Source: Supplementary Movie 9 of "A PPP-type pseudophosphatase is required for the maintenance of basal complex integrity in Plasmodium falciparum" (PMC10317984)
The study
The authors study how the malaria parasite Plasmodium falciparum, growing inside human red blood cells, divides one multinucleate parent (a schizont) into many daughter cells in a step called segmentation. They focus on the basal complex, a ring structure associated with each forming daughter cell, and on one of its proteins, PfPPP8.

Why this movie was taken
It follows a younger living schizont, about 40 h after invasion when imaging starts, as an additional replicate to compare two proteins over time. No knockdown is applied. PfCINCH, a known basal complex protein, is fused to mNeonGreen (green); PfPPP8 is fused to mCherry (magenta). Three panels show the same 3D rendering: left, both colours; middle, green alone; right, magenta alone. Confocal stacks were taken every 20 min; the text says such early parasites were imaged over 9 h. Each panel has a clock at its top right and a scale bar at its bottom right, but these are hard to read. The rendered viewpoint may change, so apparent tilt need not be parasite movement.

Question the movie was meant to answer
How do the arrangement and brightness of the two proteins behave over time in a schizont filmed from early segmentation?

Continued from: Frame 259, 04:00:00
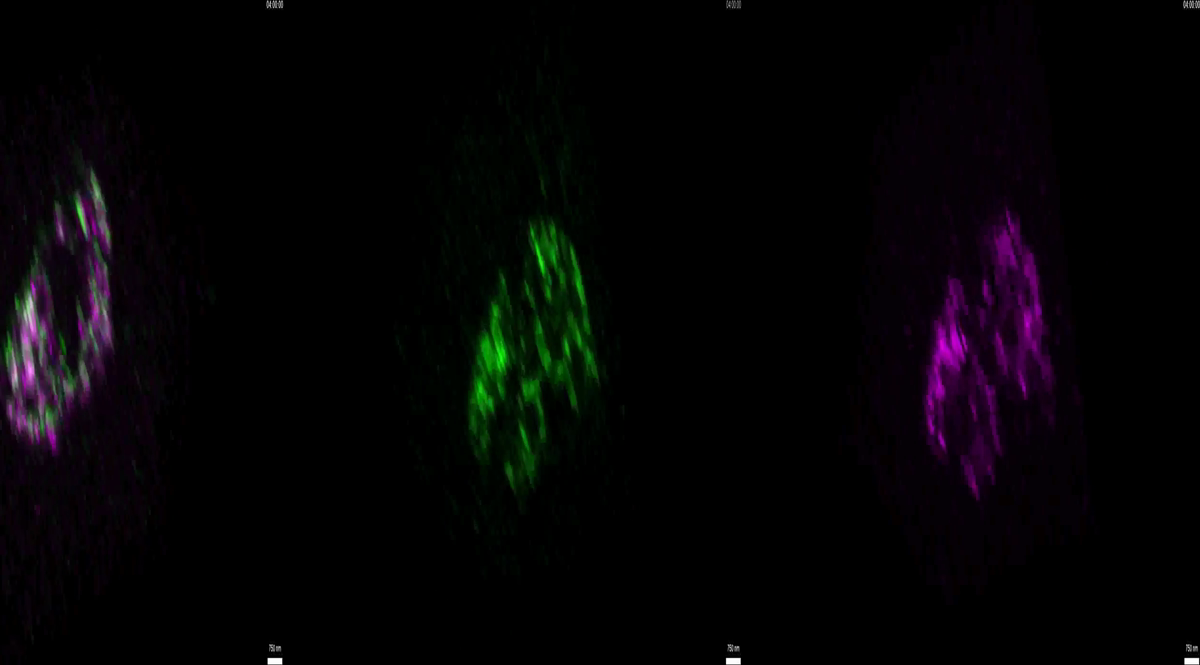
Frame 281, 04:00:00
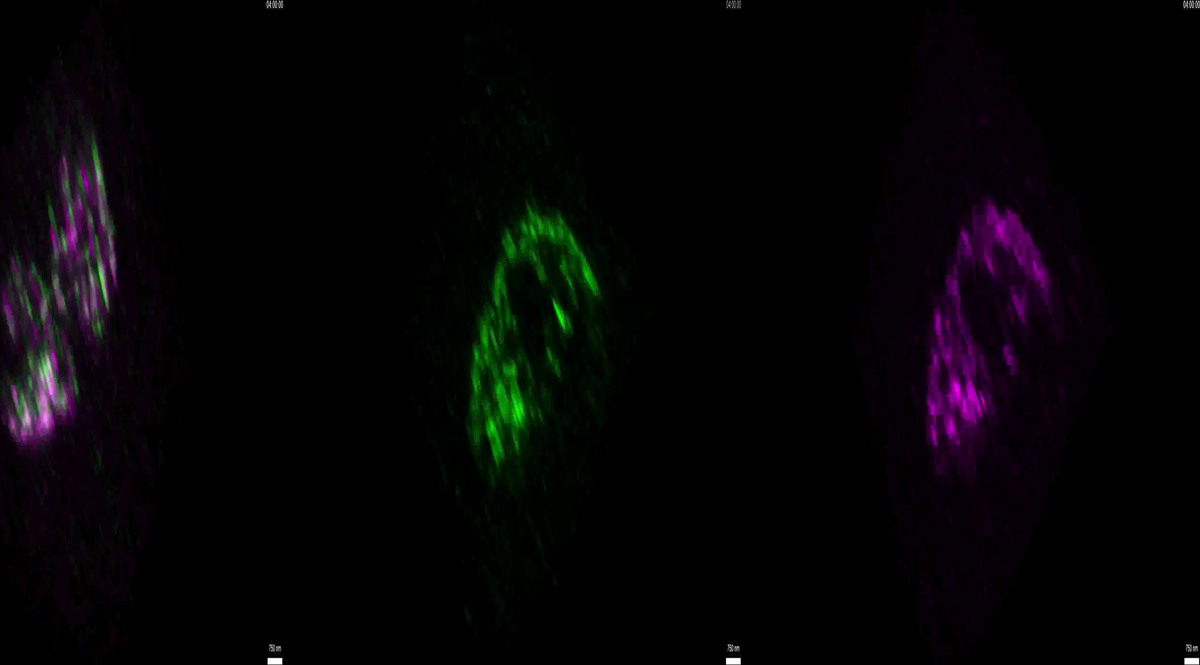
The schizont has not advanced, because the clock still reads 04:00 and the same stack is simply being turned. What the turn adds is a view of how the basal complexes are arranged in three dimensions. PfCINCH and PfPPP8 merge into two dense masses partway through the turn, then open into an arch around a dark core. This supports a shell of complexes around an interior with little of either protein, as expected while nuclei and cytoplasm there are still being enclosed. The large dark space is therefore the parasite's interior and not the opening of one basal complex.

PfPPP8 follows PfCINCH around the arch and into the dense group at one end, so they share the overall layout. Their proportions differ locally: a bright PfCINCH streak inside the arch has only modest PfPPP8. That may be uneven loading between complexes, but axial blur hides individual rings here. The arch is sparse on one side, where complexes may be fewer or their signal weaker.

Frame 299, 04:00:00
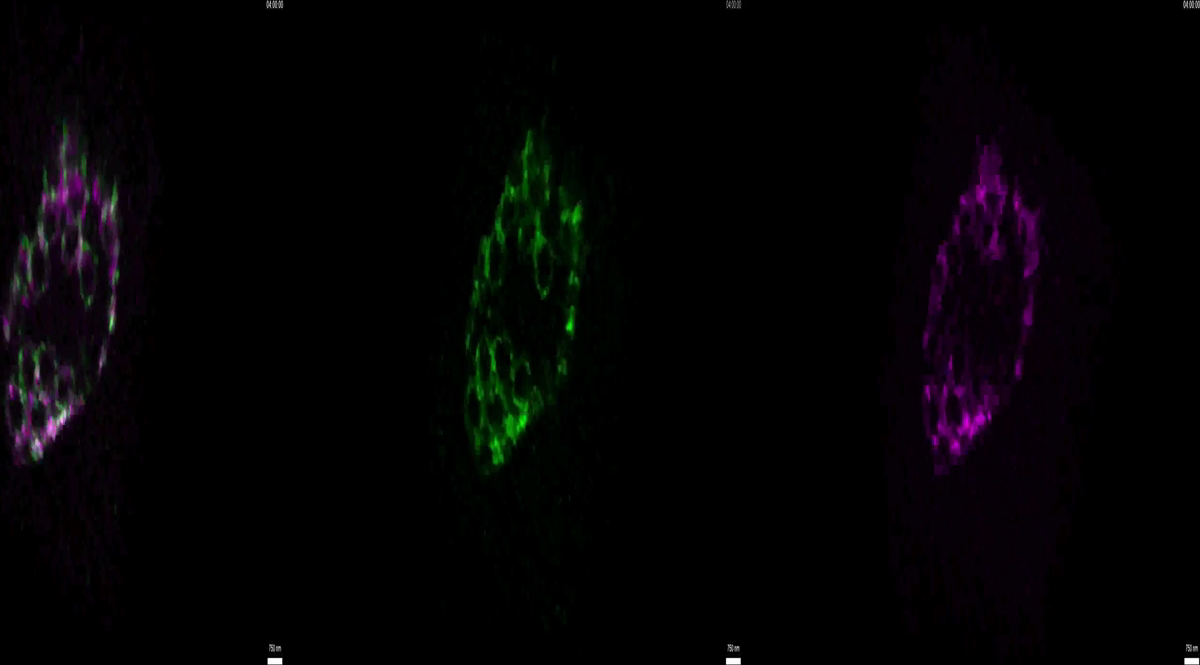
The schizont is still at the 04:00 stack, so no segmentation has occurred here; as the view turns back, the dense masses separate into individual basal complexes. At one end, PfCINCH outlines several closely packed loops with dark centres, and PfPPP8 borders at least one of the same openings. Each loop probably belongs to a different forming daughter, with neighbours packed side by side near the surface. More loops lie toward the opposite end and just inside both flanks, around the unlabelled interior.

An oval PfCINCH loop inside one flank carries PfPPP8 mainly on its upper part and little below, so coverage is uneven even within one ring, although weak signal could explain the gap.

One correction: the bright PfCINCH streak I placed inside the arch turns into part of the beaded flank rim, so the arch's sparse side was less empty than it looked. The rings remain open, with no clear narrowing.

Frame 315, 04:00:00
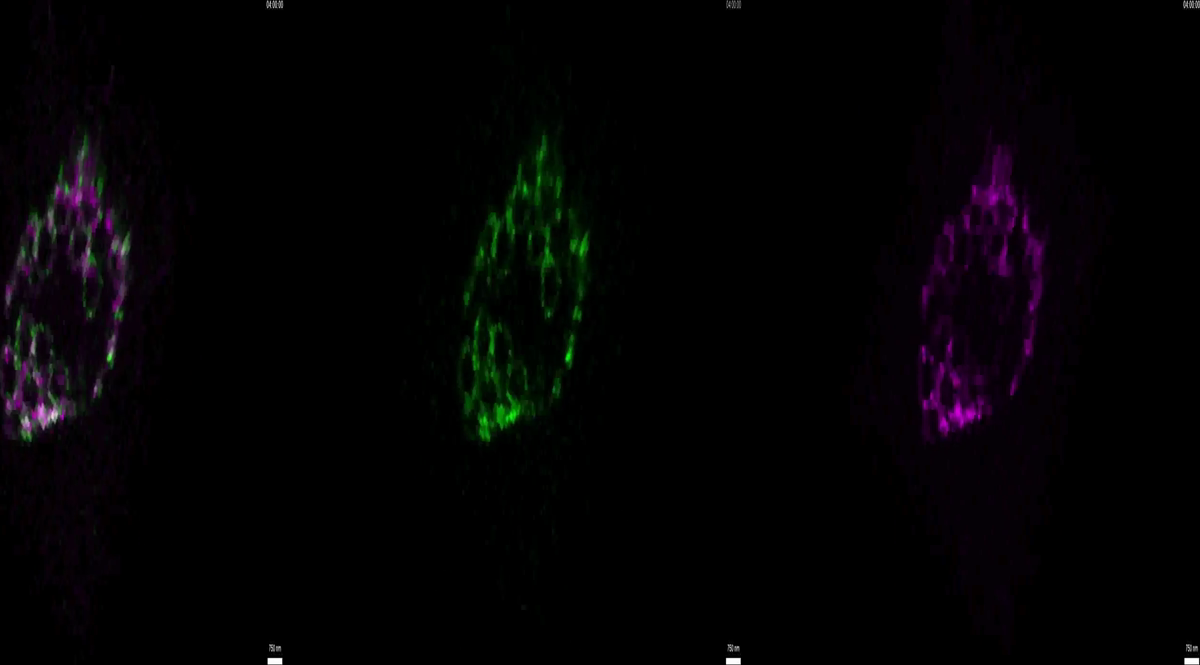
The schizont is still at the 04:00 stack, seen from a slowly changing angle, so segmentation has not progressed and any brightness shifts say nothing about recruitment.

The turn does test which features belong to the basal complexes. The packed PfCINCH loops at one end keep their dark centres throughout, as expected of separate open rings rather than patches that happen to line up. At the opposite end, PfPPP8 now borders small openings that PfCINCH also outlines in part, so the two proteins appear to share rings at both ends of the parasite.

The oval PfCINCH loop inside one flank still has PfPPP8 mainly along its upper part and almost none below. A chance overlap with a neighbouring complex would probably have shifted more with the view, so uneven loading is somewhat more credible. Because this is the same measurement, though, weak PfPPP8 signal or channel offset remains possible.

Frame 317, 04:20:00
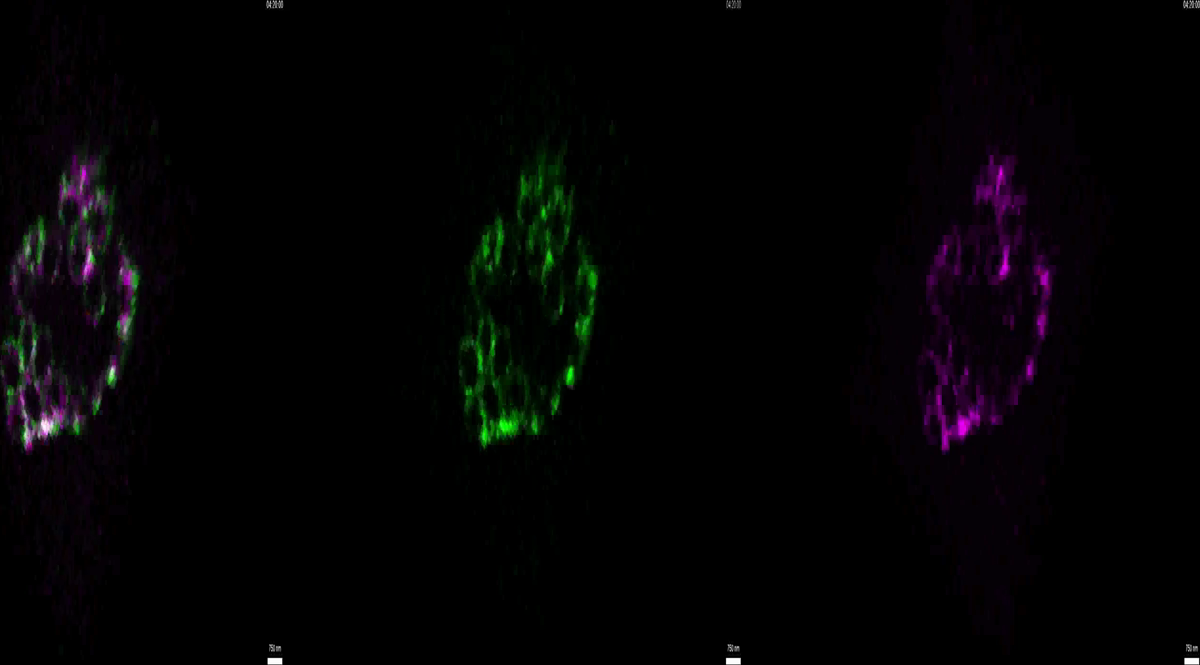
The basal complexes stay open in this new stack, so the daughters are probably still extending around their contents. PfCINCH still outlines dark-centred loops at both ends and inside the flanks around the same unlabelled interior, and none is clearly narrowing. At the tapered end the loops are regrouped, with a gap now separating them from a pair of short PfCINCH bars on the neighbouring flank. Complexes may have shifted as daughters grow, but a slight roll of the parasite would look similar.

The oval PfCINCH loop persists at about the same size, though fainter. PfPPP8 is again concentrated at its upper end, now as a brighter streak, with very little below. A second time point makes uneven coverage more credible, but the streak adjoins a neighbouring complex and may partly belong to it. Both proteins also step up in their brightest parts, PfCINCH by about a quarter and PfPPP8 by about a fifth, mainly along the opposite rim and the broad end. PfPPP8 is now at its highest level so far in an untilted view, so loading probably continues, although rings stacked along the line of view could exaggerate it at the rim.

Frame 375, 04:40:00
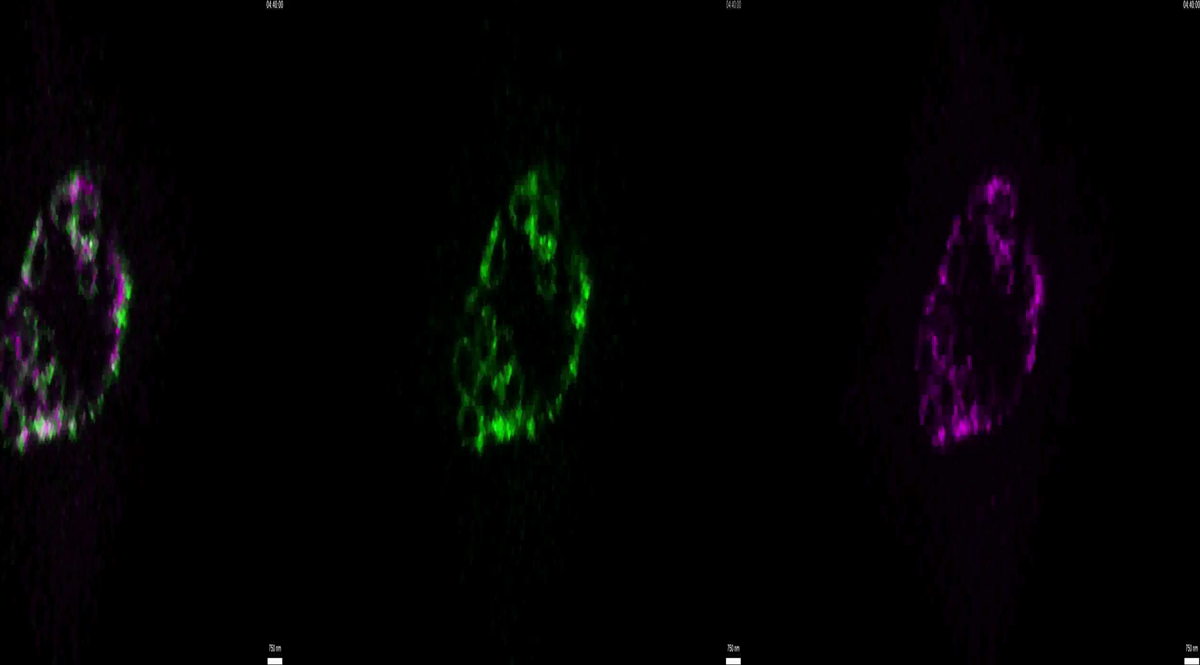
The basal complexes remain open and have probably shifted relative to one another, with no sign that the daughters are being pinched off. In a single step between stacks, the crowded group at the tapered end becomes fewer, clearer loops. PfPPP8 now curves around a dark-centred opening there that PfCINCH also outlines, more completely than at most earlier rings, which supports both proteins belonging to the same ring. On the neighbouring flank, the short PfCINCH bars become one long, narrow loop, probably a ring seen obliquely. Daughter growth could rearrange rings like this, but so could a slight roll of the parasite.

The oval loop inside the flank looks smaller, and PfPPP8 now faintly follows its lower part too. This weakens my case for lasting uneven loading; tilt or weak signal may have hidden that part earlier. The apparent shrinkage is not enough to call narrowing, since other loops stay wide and PfPPP8 shows no general rise.

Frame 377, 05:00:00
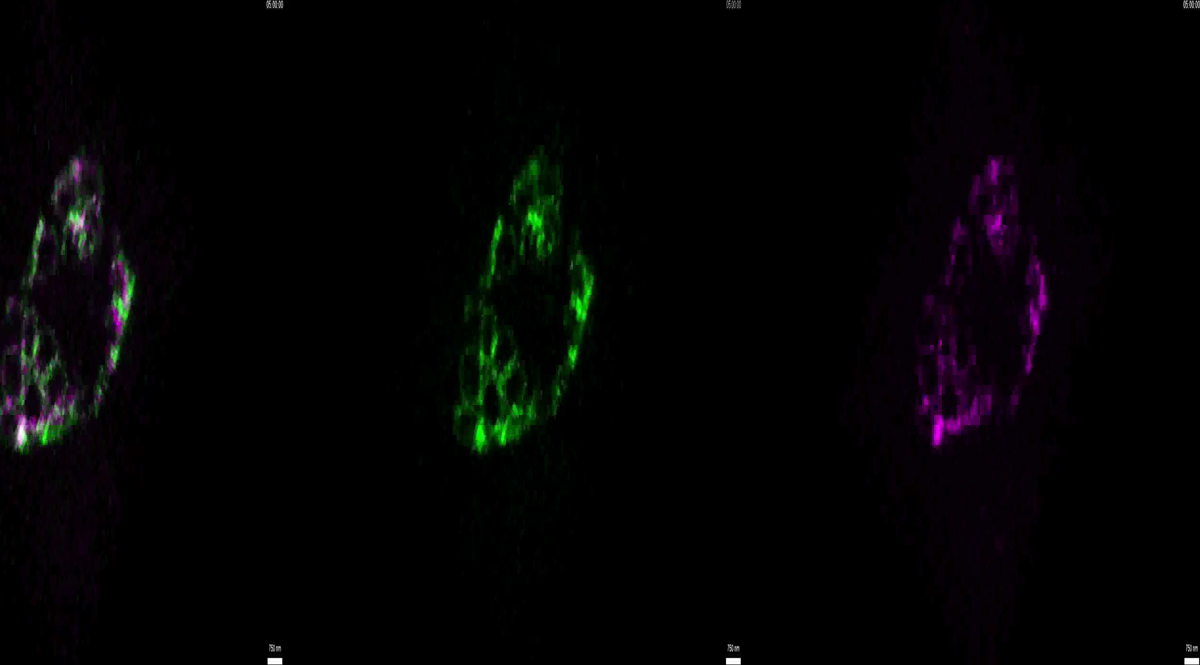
The basal complexes are still open, most clearly now at the schizont's broad end, so the daughters there are probably still enclosing their contents. In the new stack, PfCINCH outlines several adjoining dark-centred loops at that end, and PfPPP8 borders one of these openings on several sides, again placing both proteins on the same ring. At the outer corner of this group, both proteins form one bright, overlapping patch. This could be local accumulation or neighbouring rings stacked along the line of view. PfPPP8 does not rise elsewhere and is dimmer along the adjacent flank, so general recruitment is unlikely.

At the tapered end, the PfPPP8 curve I described at 04:40 has broken up, and a compact patch of both proteins now sits below the tip. A ring turning edge-on is more likely than rapid closure, because other loops stay wide and the unlabelled interior has not shrunk. The long, narrow flank loop persists, with its PfPPP8 weaker.

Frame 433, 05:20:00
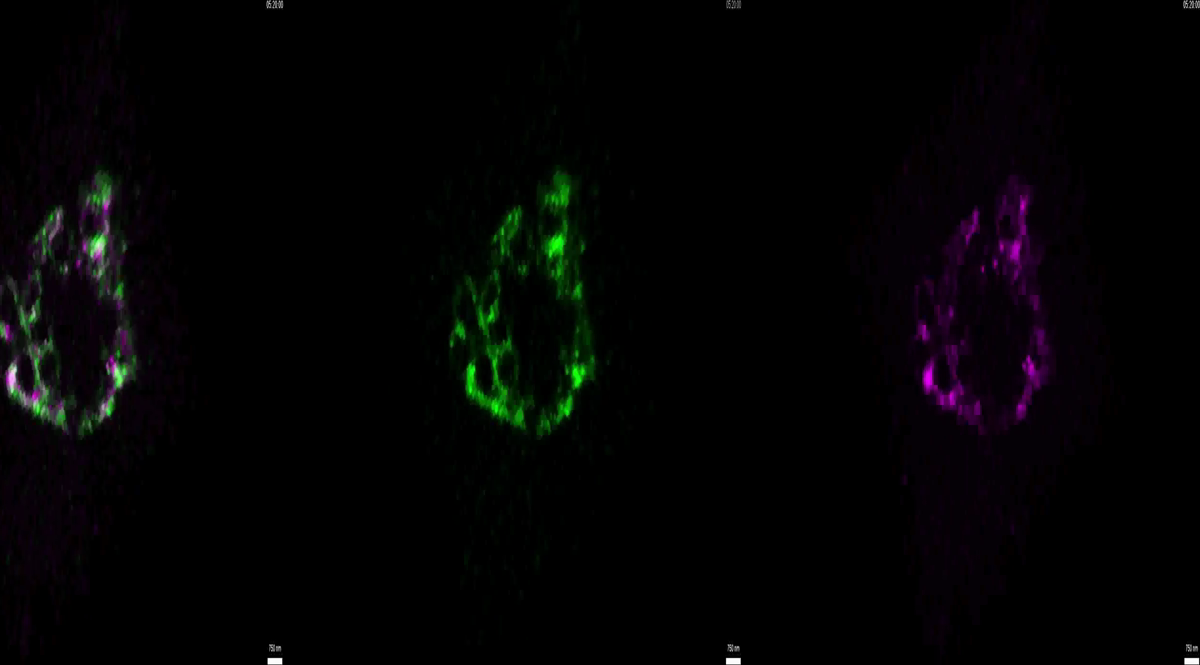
The basal complexes remain open, so the daughters are probably still enclosing their contents, and most of the rearrangement here looks like a gradual turn of the view, with perhaps a small shift between stacks. The long, narrow PfCINCH structure on the flank near the tapered end opens into an oval loop with a dark centre, supporting my reading of it as a ring seen obliquely. PfPPP8 follows mainly its outer side. Below it, PfCINCH outlines a chain of adjoining loops down to the broad end, as expected of neighbouring daughters packed near the surface.

The bright, overlapping corner patch at the broad end spreads into a band along the rim, so stacked rings explain part of it. PfPPP8 stays strong at that corner, though, so local enrichment is still possible. The compact patch below the tip stays bright in PfCINCH and has not opened, leaving its identity as an edge-on ring unproven. General narrowing is not evident. PfPPP8 dims by about a sixth overall in the new stack while PfCINCH holds steady, so its level may have begun to fall from the peak near 04:20; loss from the rings and bleaching are both possible.

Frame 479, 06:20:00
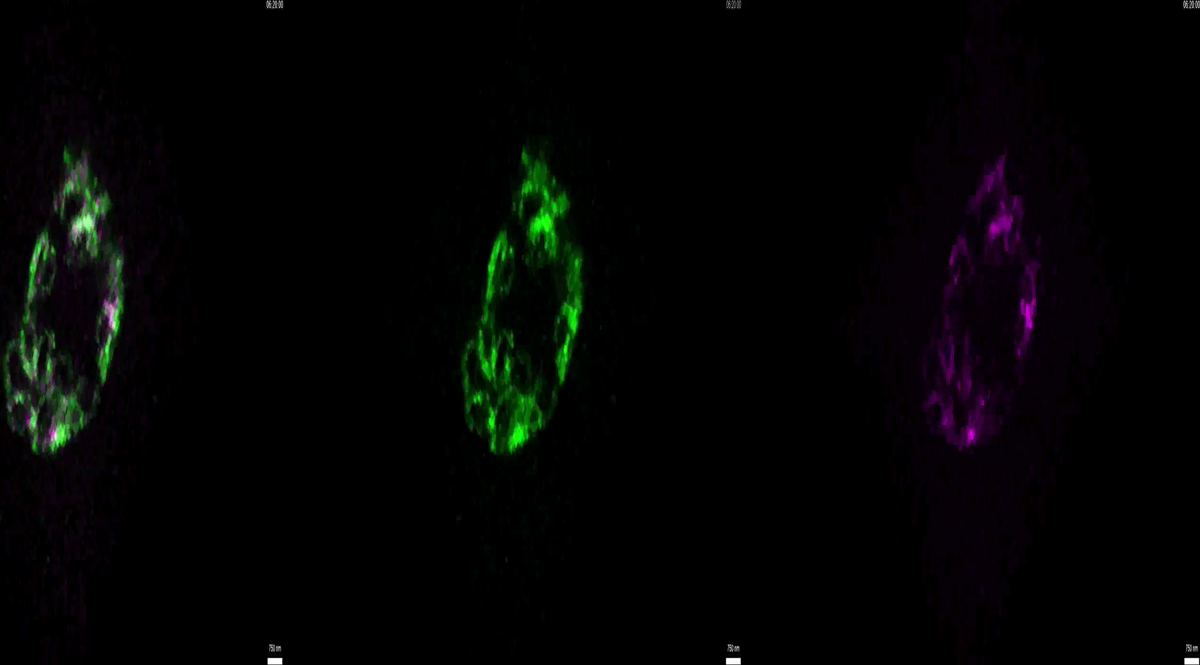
The basal complexes remain open and are probably at or near full width, with neighbouring daughters packed closely. During this hour PfCINCH resolves into thin-walled, adjoining loops along one flank and around the broad end, most clearly before the latest view, where they overlap again. The oval loop nearer the tapered end persists but looks narrower. The whole outline has also become slimmer and longer, partly in one step between stacks, so a roll of the parasite or a changed viewpoint explains this better than constriction. The narrower dark interior is therefore weak evidence that cytoplasm is being enclosed.

PfPPP8 still accompanies PfCINCH but unevenly: its bright corner at the broad end fades early, and its strongest patch is now on the opposite flank. This weakens my suggestion of lasting enrichment at that corner. The compact patch below the tip becomes a bar bordering a small dark opening, with both proteins strong, so it is more likely part of one or more open rings than a closed one. The two proteins now diverge: PfCINCH rises modestly with the new stacks, by about a tenth in its brightest parts, while PfPPP8 falls by a similar amount or slightly more. PfCINCH is probably still being added as PfPPP8 leaves or bleaches.

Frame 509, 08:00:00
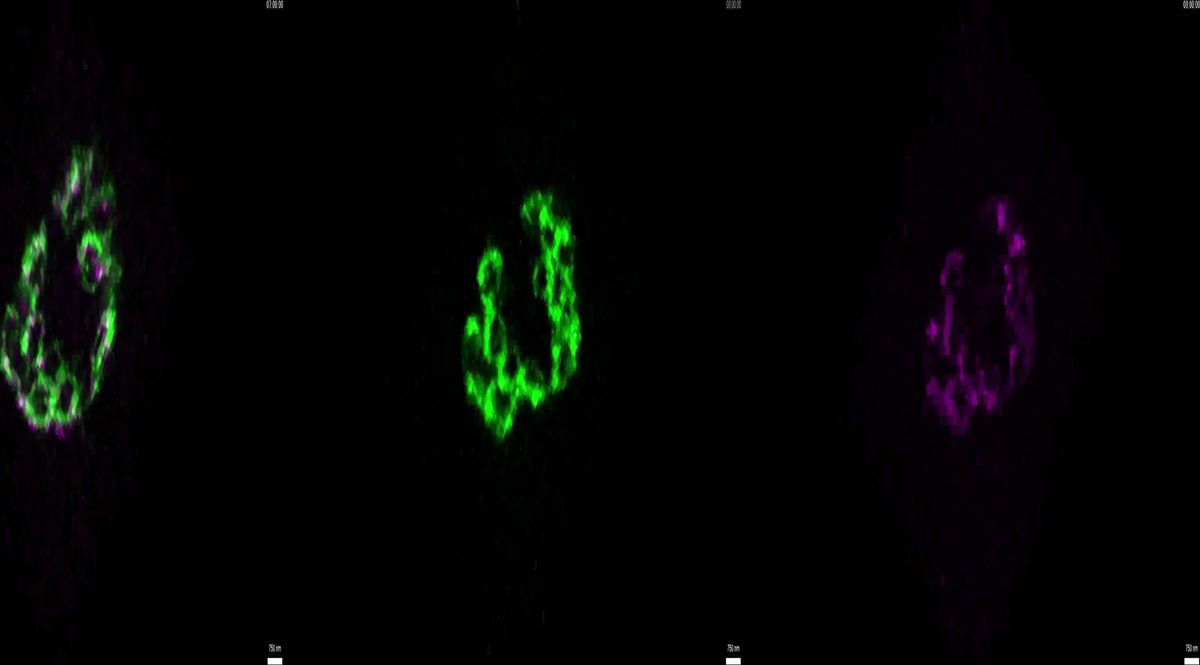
The basal complexes may be passing from widening toward narrowing, but no individual ring shows it yet. Over these 100 minutes, PfCINCH first resolves into separate rings, including a round one inside the flank opposite the older oval loop. By 08:00 many rings have brighter walls, joined in a nearly continuous chain, and the labelled shell is shorter by nearly a fifth, mostly at the tapered end. The brightest PfCINCH rises by about a quarter and starts to reach the top of the display range, which makes walls look thicker and openings smaller than they are. The oval ring is about as tall as at 06:20, and a ring at the broad end keeps its diameter from 07:00. Shell shortening would fit the start of contraction, which in other work begins at about 46 h after invasion (PMC11175456), but a roll of the parasite could look similar.

PfPPP8 still follows the same layout but stays dim and patchy, drifting slightly lower while PfCINCH climbs. Its local loss, bleaching or weaker detection could explain this. The two-protein view still reads 07:00 and lags the single-protein views, so it cannot show overlap at 08:00. It does show PfPPP8 along part of the round PfCINCH ring at 07:00, supporting a shared ring then.

